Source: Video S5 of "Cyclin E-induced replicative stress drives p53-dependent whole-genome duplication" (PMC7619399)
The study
The authors use live imaging of human cell lines carrying a FUCCI cell-cycle reporter to ask how cells respond to replicative stress, and what part p53 plays in that response.

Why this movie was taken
HTERT-RPE1 cells (untransformed human retinal epithelial cells), either p53 wild-type or p53 knockout, were treated with 1 µM aphidicolin, a DNA polymerase inhibitor, and imaged for 72 h. Red is mCherry-Cdt1 fragment and green is mVenus-geminin fragment, merged with phase contrast: red only = G1, green only = S, both (yellow) = G2. There is no separate DNA or histone marker. 20x objective, one image every 20 min. One field fills the frame; the clock (h:min:s) reads 24:20 in the first usable frame and 71:40 in the last, and its zero is probably drug addition. The frame count suggests two clips in sequence, probably wild-type then knockout, with the clock restarting; this is not confirmed. Scale bar 30 µm.

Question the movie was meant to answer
What happens over time to the reporter colours, nuclei and shape of cells kept in aphidicolin, and does this depend on p53?

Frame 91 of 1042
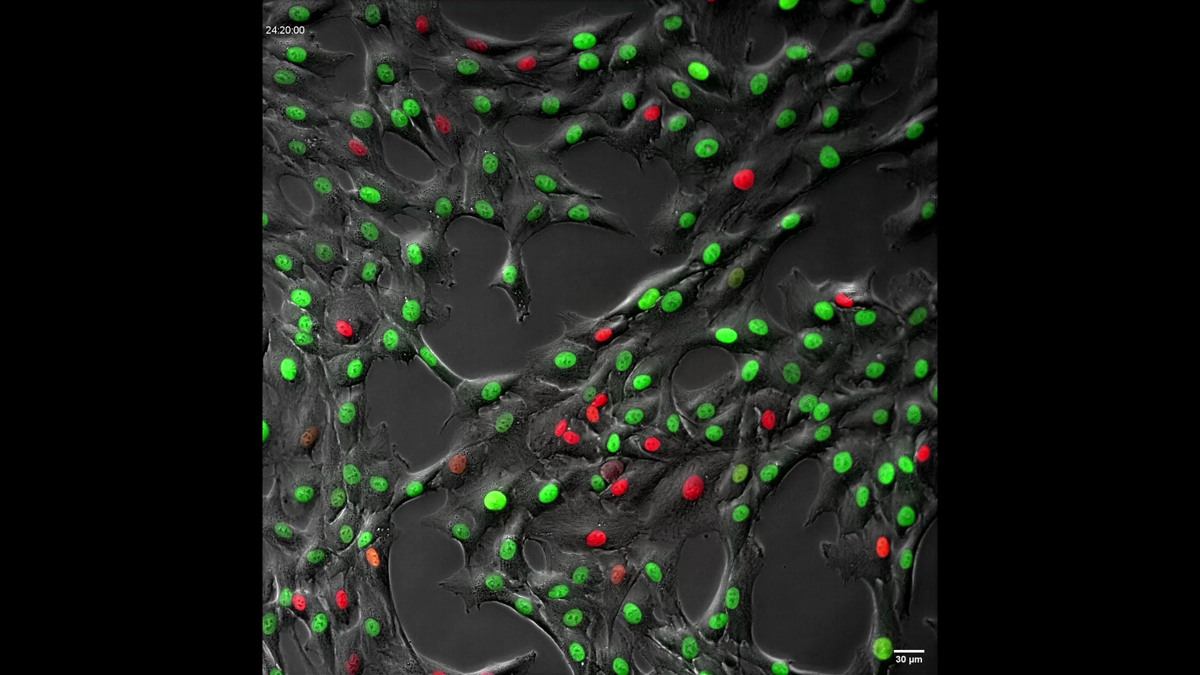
These RPE1 cells carry a reporter that reads out two protein-destruction systems. Known from other work, APC/C-Cdh1 destroys the geminin fragment in G1, while CRL4-Cdt2 destroys the Cdt1 fragment when PCNA is loaded on replicating DNA. Cells therefore normally pass from Cdt1 only (G1) to geminin only (S) to both (G2), then divide and lose geminin. Aphidicolin blocks the replicative polymerases, so forks stall and ATR-Chk1 signalling should restrain mitotic entry. p53, through p21, could then push damaged cells out of the cycle; the experiment asks how cell fate differs without it.

At about 24 h, probably counted from drug addition, most cells are held in S phase: about 130 of 160 nuclei carry geminin without Cdt1, far more than a freely cycling population would usually show. Only a few nuclei carry both markers, so few cells have reached G2, and I see no clearly rounded mitotic cell. A minority, just under thirty, hold Cdt1 alone, some in close pairs that may be sisters; these could be G1 cells that never entered S or cells that lost geminin without dividing, which one frame cannot separate. The cells remain spread and attached with mostly smooth oval nuclei, so arrest has not yet caused widespread death. The opening card names simply RPE1 in aphidicolin, 24-72 h, with no knockout, so this is almost certainly the wild-type clip.

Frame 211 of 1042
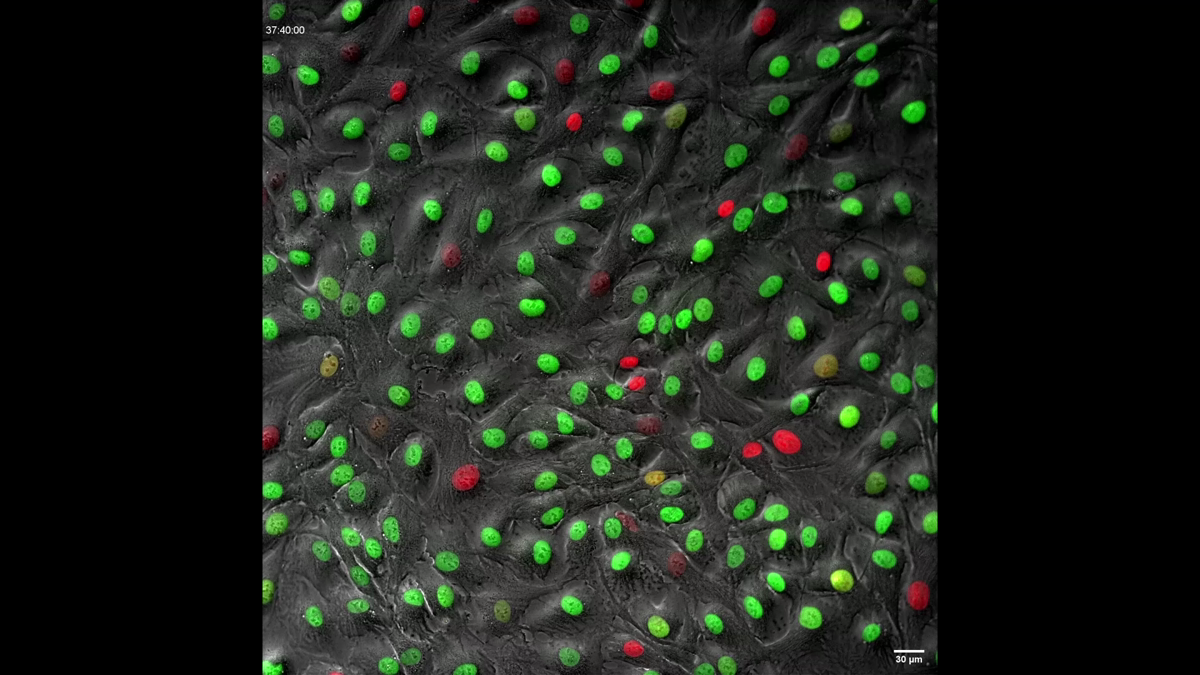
Most cells remain blocked in S phase 13 h later: geminin-positive, Cdt1-negative nuclei still dominate, about 136 of 169. No cell rounds up for mitosis, and nuclear number changes little. The cells have nevertheless closed the gaps and become broad and flat, and the geminin-positive nuclei have enlarged by roughly a third in area, so spreading and continued growth account for the cover better than proliferation does.

A minority are changing state. Some geminin-positive nuclei regain Cdt1, suggesting CRL4-Cdt2 activity is falling as they leave S phase. About a dozen have already begun to lose geminin, and at least one dim double-positive nucleus becomes dim Cdt1-only while remaining single and oval, consistent with geminin loss without mitosis. p53-p21 lowering CDK activity and re-activating APC/C-Cdh1 could explain this, but neither is imaged.

A large Cdt1-only nucleus persists throughout, a long G1-like state. Another Cdt1-rich cell seems to gain geminin, so my earlier reading of double-positive nuclei as G2 was too broad: some may be entering S.

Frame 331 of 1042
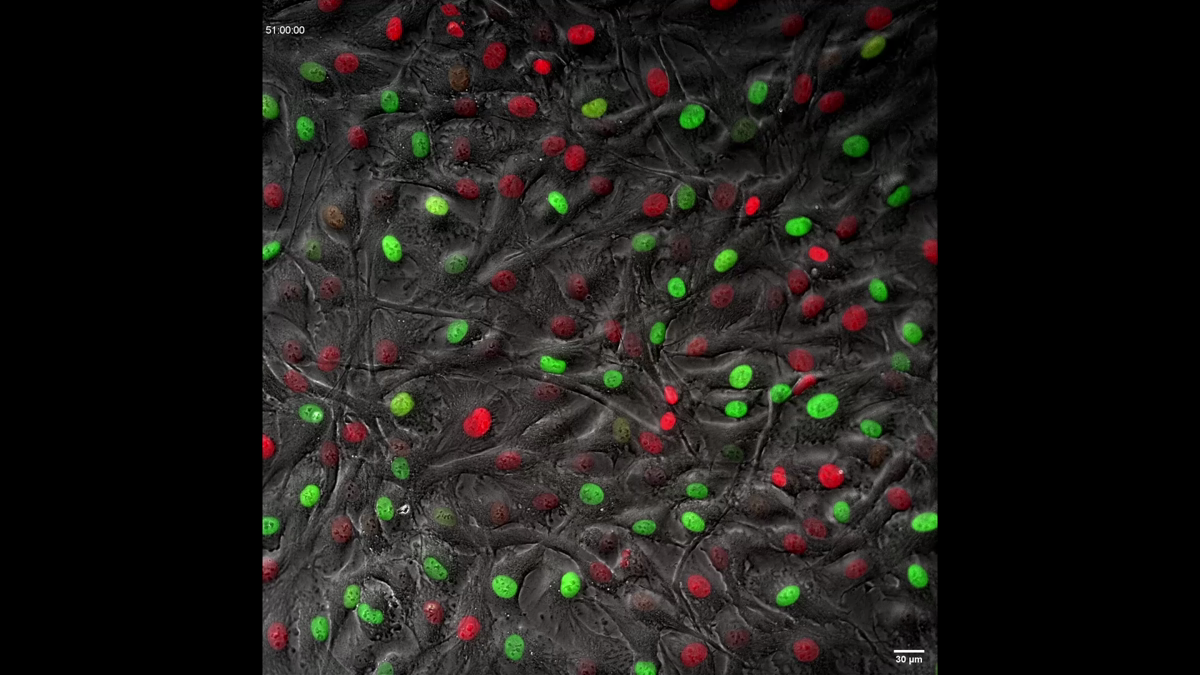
The population is now leaving S-phase arrest without dividing. Geminin-only cells still dominate at 42 h, but over the next 9 h cell after cell loses geminin and accumulates Cdt1, until Cdt1-only nuclei outnumber geminin-positive ones by about 95 to 60. Their number changes little, and no cell rounds up for mitosis. Almost all nuclei stay single and oval; one small Cdt1-only nucleus, already irregular at 40 h, shrinks and breaks up by about 50 h, probably a lone dying cell. Many nuclei pass through a dim state with little of either reporter before Cdt1 builds up. One bright double-positive, G2-like cell becomes Cdt1-only between 42 and 44 h with its large nucleus intact.

Geminin loss without mitosis suggests early APC/C-Cdh1 activation, probably through p53-p21 suppression of CDKs, so these G1-like cells may carry replicated or partly replicated DNA. RPE1 cells with persistent DNA damage in G2 also collapse to a G1-like state through p53 and p21 (PMC12316910). The staggered timing points to a threshold each cell reaches separately.

The reverse route also exists: a large Cdt1-rich cell gains geminin at 42 h, loses Cdt1 by about 46 h and stays geminin-only, so it entered S phase despite the drug.

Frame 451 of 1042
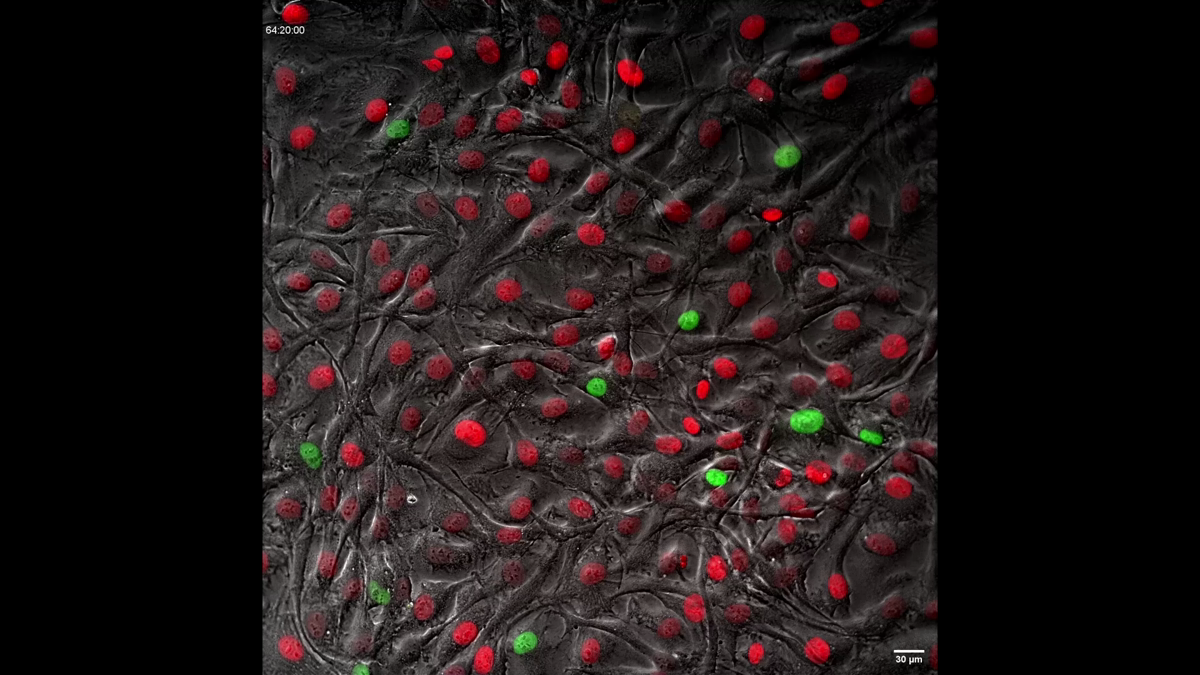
The population has almost completed its exit from S phase without dividing. Geminin-positive nuclei fall from about 60 to about a dozen in 13 h, mostly in the first 6-7 h, and nearly every other nucleus now holds Cdt1 alone. Nuclear number stays similar, nuclei almost all remain single and oval, and no mitotic rounding or sister-pair formation is seen.

Each exit is short compared with the preceding arrest but is not abrupt: one bright geminin-positive cell dims by 53 h, is nearly dark by 55 h, then slowly builds up Cdt1, and across the population geminin typically takes 2-3 h to disappear. In RPE1 cells, geminin is destroyed within 30 min at normal mitosis but over hours when DNA-damaged G2 cells collapse to G1 (PMC12316910), so the slow course here fits early, partial APC/C-Cdh1 activation instead of mitotic exit. Cdt1 must then be resynthesised. I see no converted cell regain geminin, so the state looks stable over these hours, probably held by p53-p21; permanent senescence is not shown.

A few cells resist, including one very large geminin-only nucleus still bright at 64 h. They may have entered S late or have lower p21. The sheet stays attached, so withdrawal, not death, is the main fate.

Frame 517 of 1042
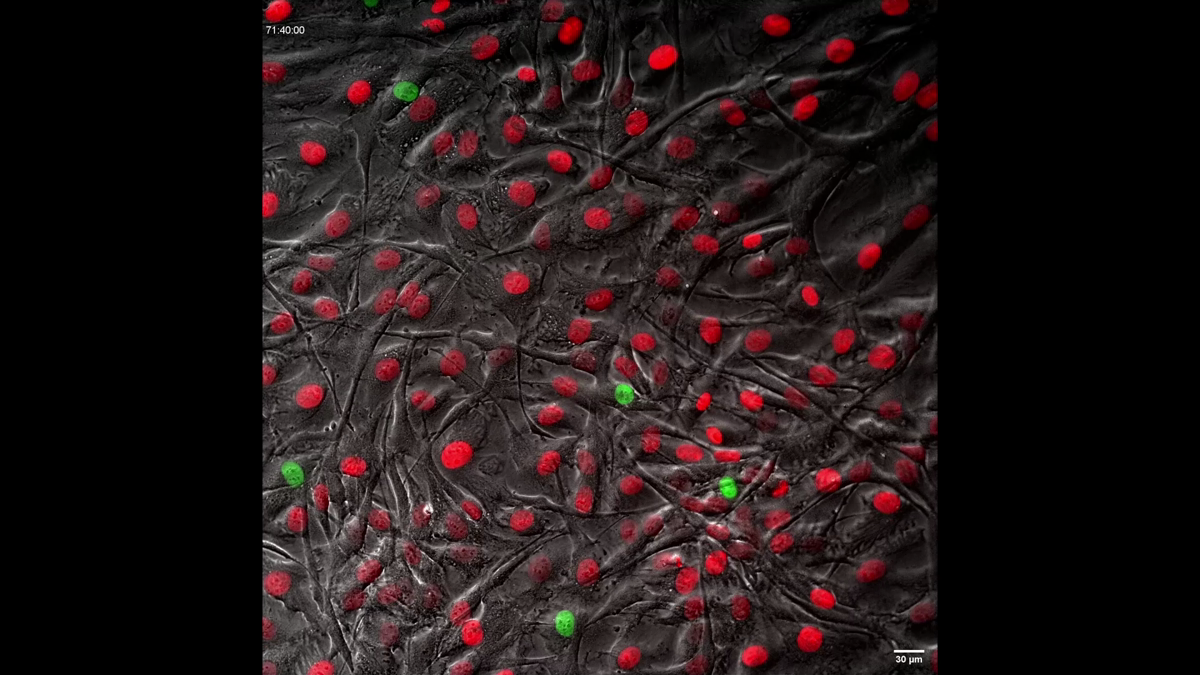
The last S-phase holdouts are now giving up geminin as well, so most of them were late rather than resistant. The very large nucleus stays bright to about 66 h, dims through 67-68 h and is dark by 69 h, without rounding up or dividing. Two nearby cells follow a similar course within a few hours. Loss spread over about 3 h after days of arrest repeats the gradual course of the earlier exits and again fits APC/C-Cdh1 becoming active outside mitosis.

The route varies: one cell farther away regains some Cdt1 while geminin is still fading, then becomes weakly Cdt1-only, so in some cells the two destruction systems switch over with overlap.

About half a dozen geminin-positive nuclei remain, one having entered from the field edge. One survivor becomes indented but keeps its geminin, which argues against completed mitosis. I see no converted cell regain geminin, and the sheet stays attached. By nearly 72 h the population is overwhelmingly G1-like and undivided, as expected if p53-p21 enforces withdrawal; the presumed knockout clip should test that.

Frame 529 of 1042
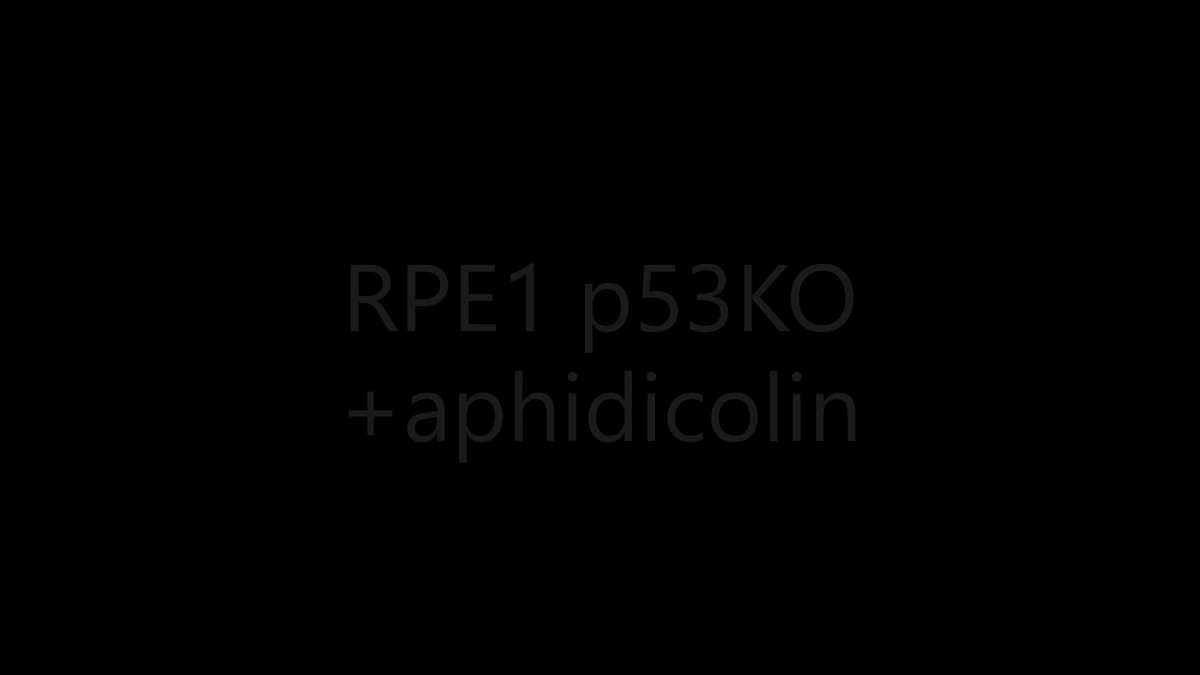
The title card now names the next cells as RPE1 p53 knockout in aphidicolin, so the population followed until 71:40 was very probably the p53 wild-type one, as I had presumed. No cells are shown here, so nothing biological changed.

The comparison is now well defined. If p53, probably through p21, drives the exit from S phase without division, knockout cells under the same block should keep geminin far longer, or lose it only by rounding up and dividing, and few should become single Cdt1-only nuclei. If they convert on a similar schedule, geminin loss must have a p53-independent cause, such as slow decline of CDK activity or of geminin synthesis during prolonged arrest. A third possibility is that knockout cells, lacking this exit, enter mitosis with under-replicated DNA, giving misshapen or fragmented nuclei, or die. ATR-Chk1 does not require p53, so the initial S-phase arrest itself should still form.

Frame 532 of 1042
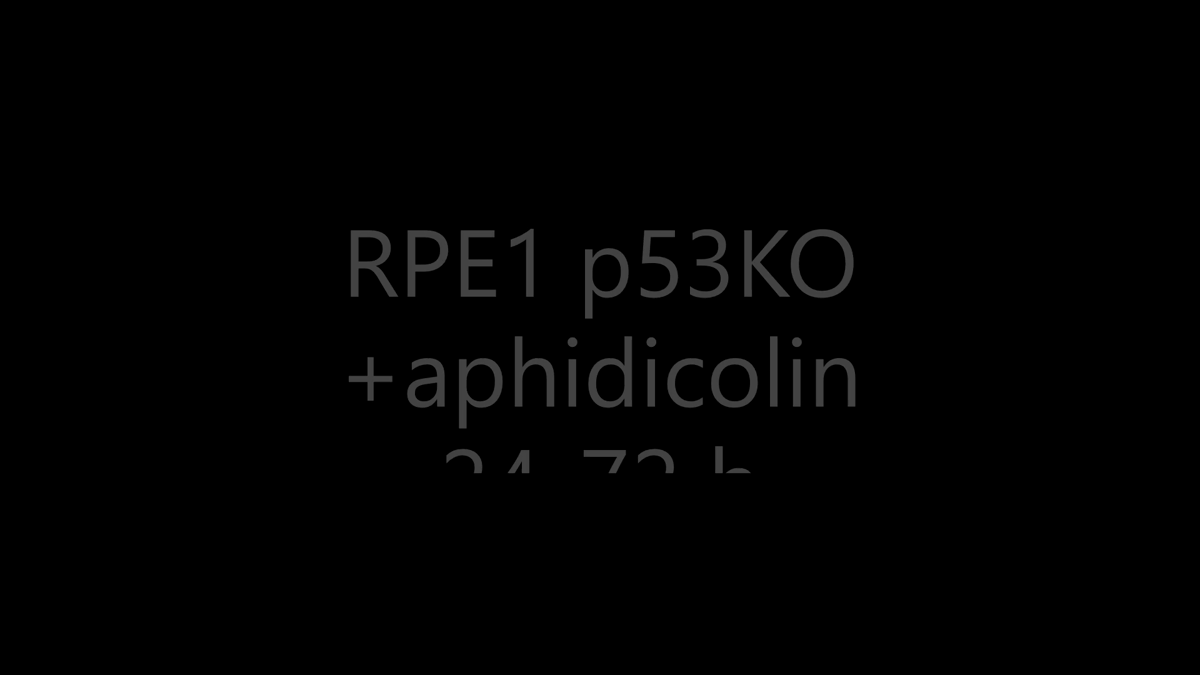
No cells are shown yet, so nothing biological has changed. The card now adds a partly revealed line that appears to read 24-72 h, so the knockout cells should be followed over the same stretch of aphidicolin treatment as the wild-type ones. This also supports reading the clock as time since drug addition.

Matched timing makes the test sharper. Wild-type cells gave up geminin mostly between about 42 and 58 h, so that is when p53 loss should show most clearly if p53 drives the exit. The first 24 h of treatment remain unseen. Knockout cells could therefore already differ at the start, for instance in how many have entered S phase, because p53-p21 is known from other work to hold some cells in G1. The starting mix of reporter states needs checking before later differences are put down to a failure to withdraw.

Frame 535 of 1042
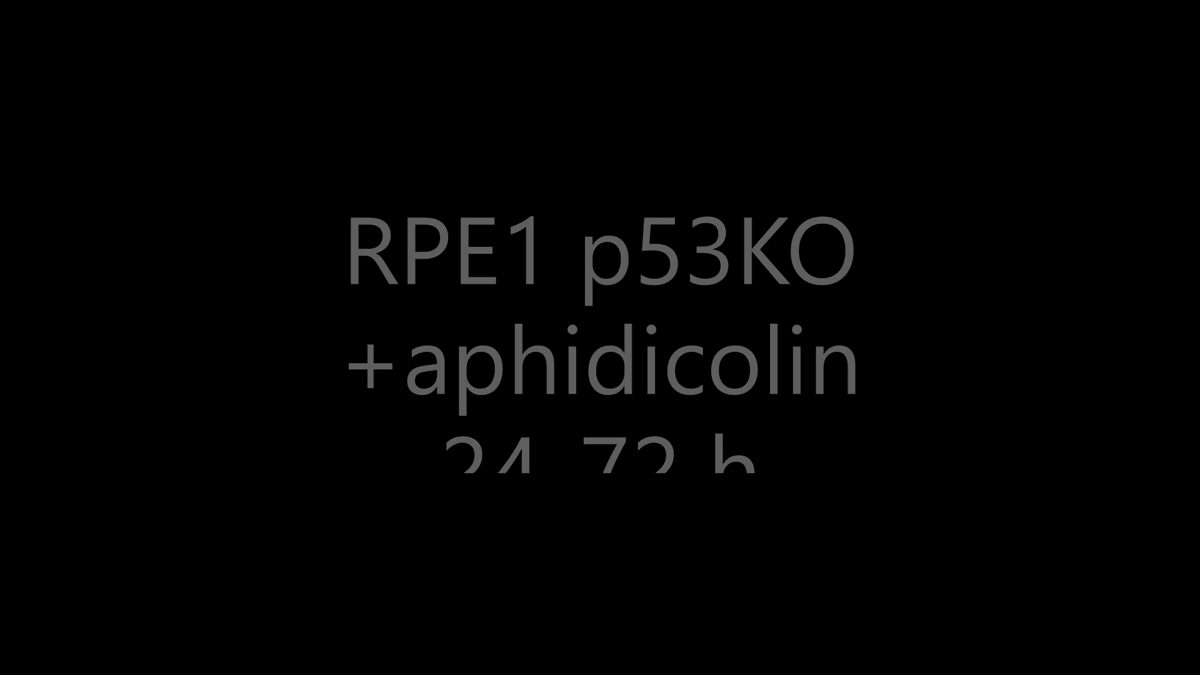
No cells are in view yet, only the title card for the p53-knockout population at what appears to be 24-72 h in aphidicolin. This interval therefore says nothing new about how the cells behave, and the earlier readings stand.

When the knockout cells appear, loss of geminin alone will not distinguish the possible fates, because APC/C destroys it both in mitosis and in early withdrawal from the cycle. The test is what each cell does around that loss: whether it rounds up and yields two nuclei, or stays flat with one nucleus that later builds up Cdt1, as the wild-type cells did.

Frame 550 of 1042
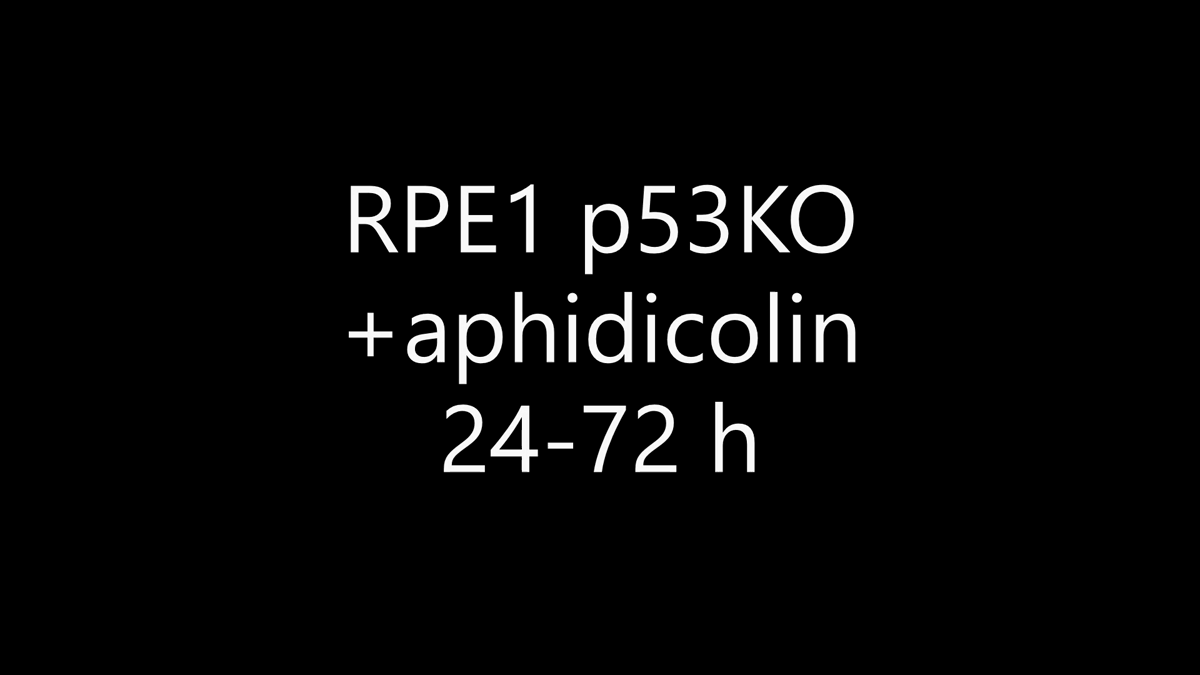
The knockout cells are still not in view, so this interval shows no biological change. The completed card confirms that RPE1 p53-knockout cells will be followed from 24 to 72 h in aphidicolin, which settles the interval I had read only tentatively and makes it almost certain that the clock counts from drug addition.

Both populations are therefore seen only after a day of stalled replication, when the wild-type cells were mostly held with geminin and without Cdt1. If the knockout cells begin in a similar state, that would support an S-phase block that does not need p53, probably through ATR-Chk1, and would place any p53 effect later, in how the arrest ends. If many already lack geminin or have misshapen nuclei, the two genotypes must have diverged during the unseen first day.

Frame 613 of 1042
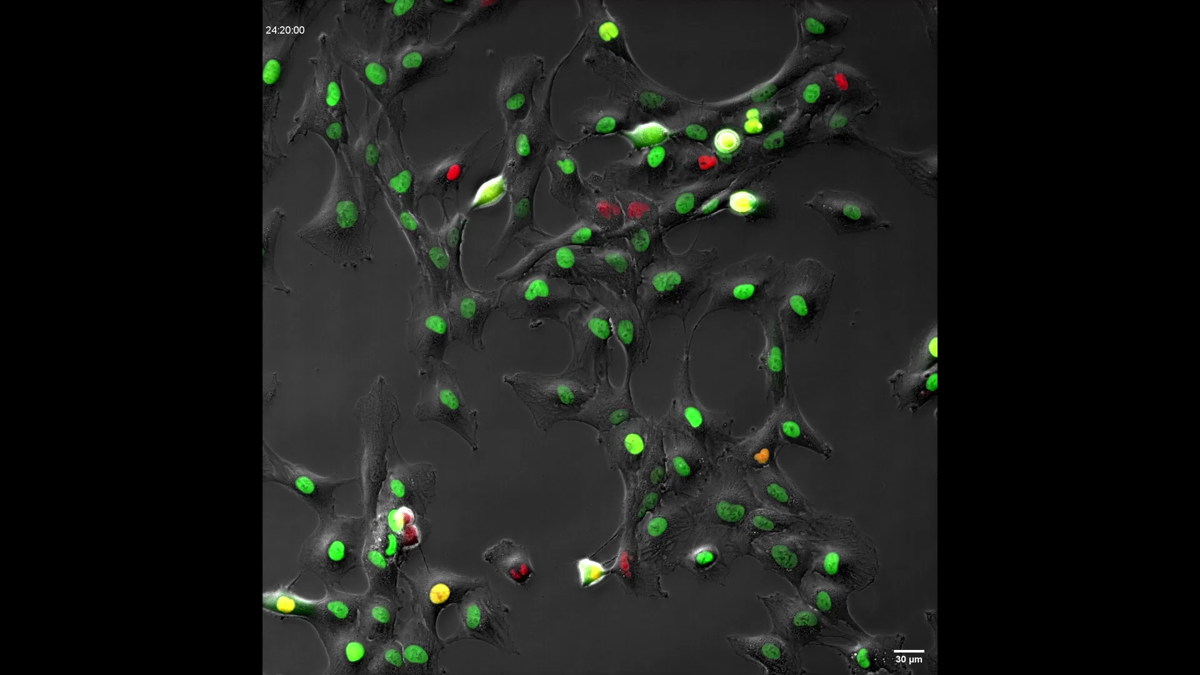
The knockout cells have also accumulated in S phase: at 24 h about 73 of 92 nuclei carry geminin without Cdt1, a share like the wild type's. The initial block therefore does not need p53, which fits ATR-Chk1 restraint, though neither kinase is imaged.

The outcome already differs in a minority. Several cells are rounded or contracted and phase-bright, some with reporter signal throughout the cell body. That is what nuclear envelope breakdown in mitosis would produce, but shrinking, dying cells could look similar. One bright, compact cell holds two neighbouring Cdt1-rich masses and no geminin, which looks like a cell finishing division, since APC/C destroys geminin at mitotic exit. Two neighbouring cells hold dim, lobed Cdt1-only nuclei, and another has a Cdt1-positive nucleus in pieces. These are probably products of faulty divisions with under-replicated DNA, since wild-type nuclei stayed single and oval when they lost geminin.

So the genotypes probably began to diverge during the unseen first day, with some knockout cells escaping into mitosis. One time point cannot show the order; following the rounded cells should.

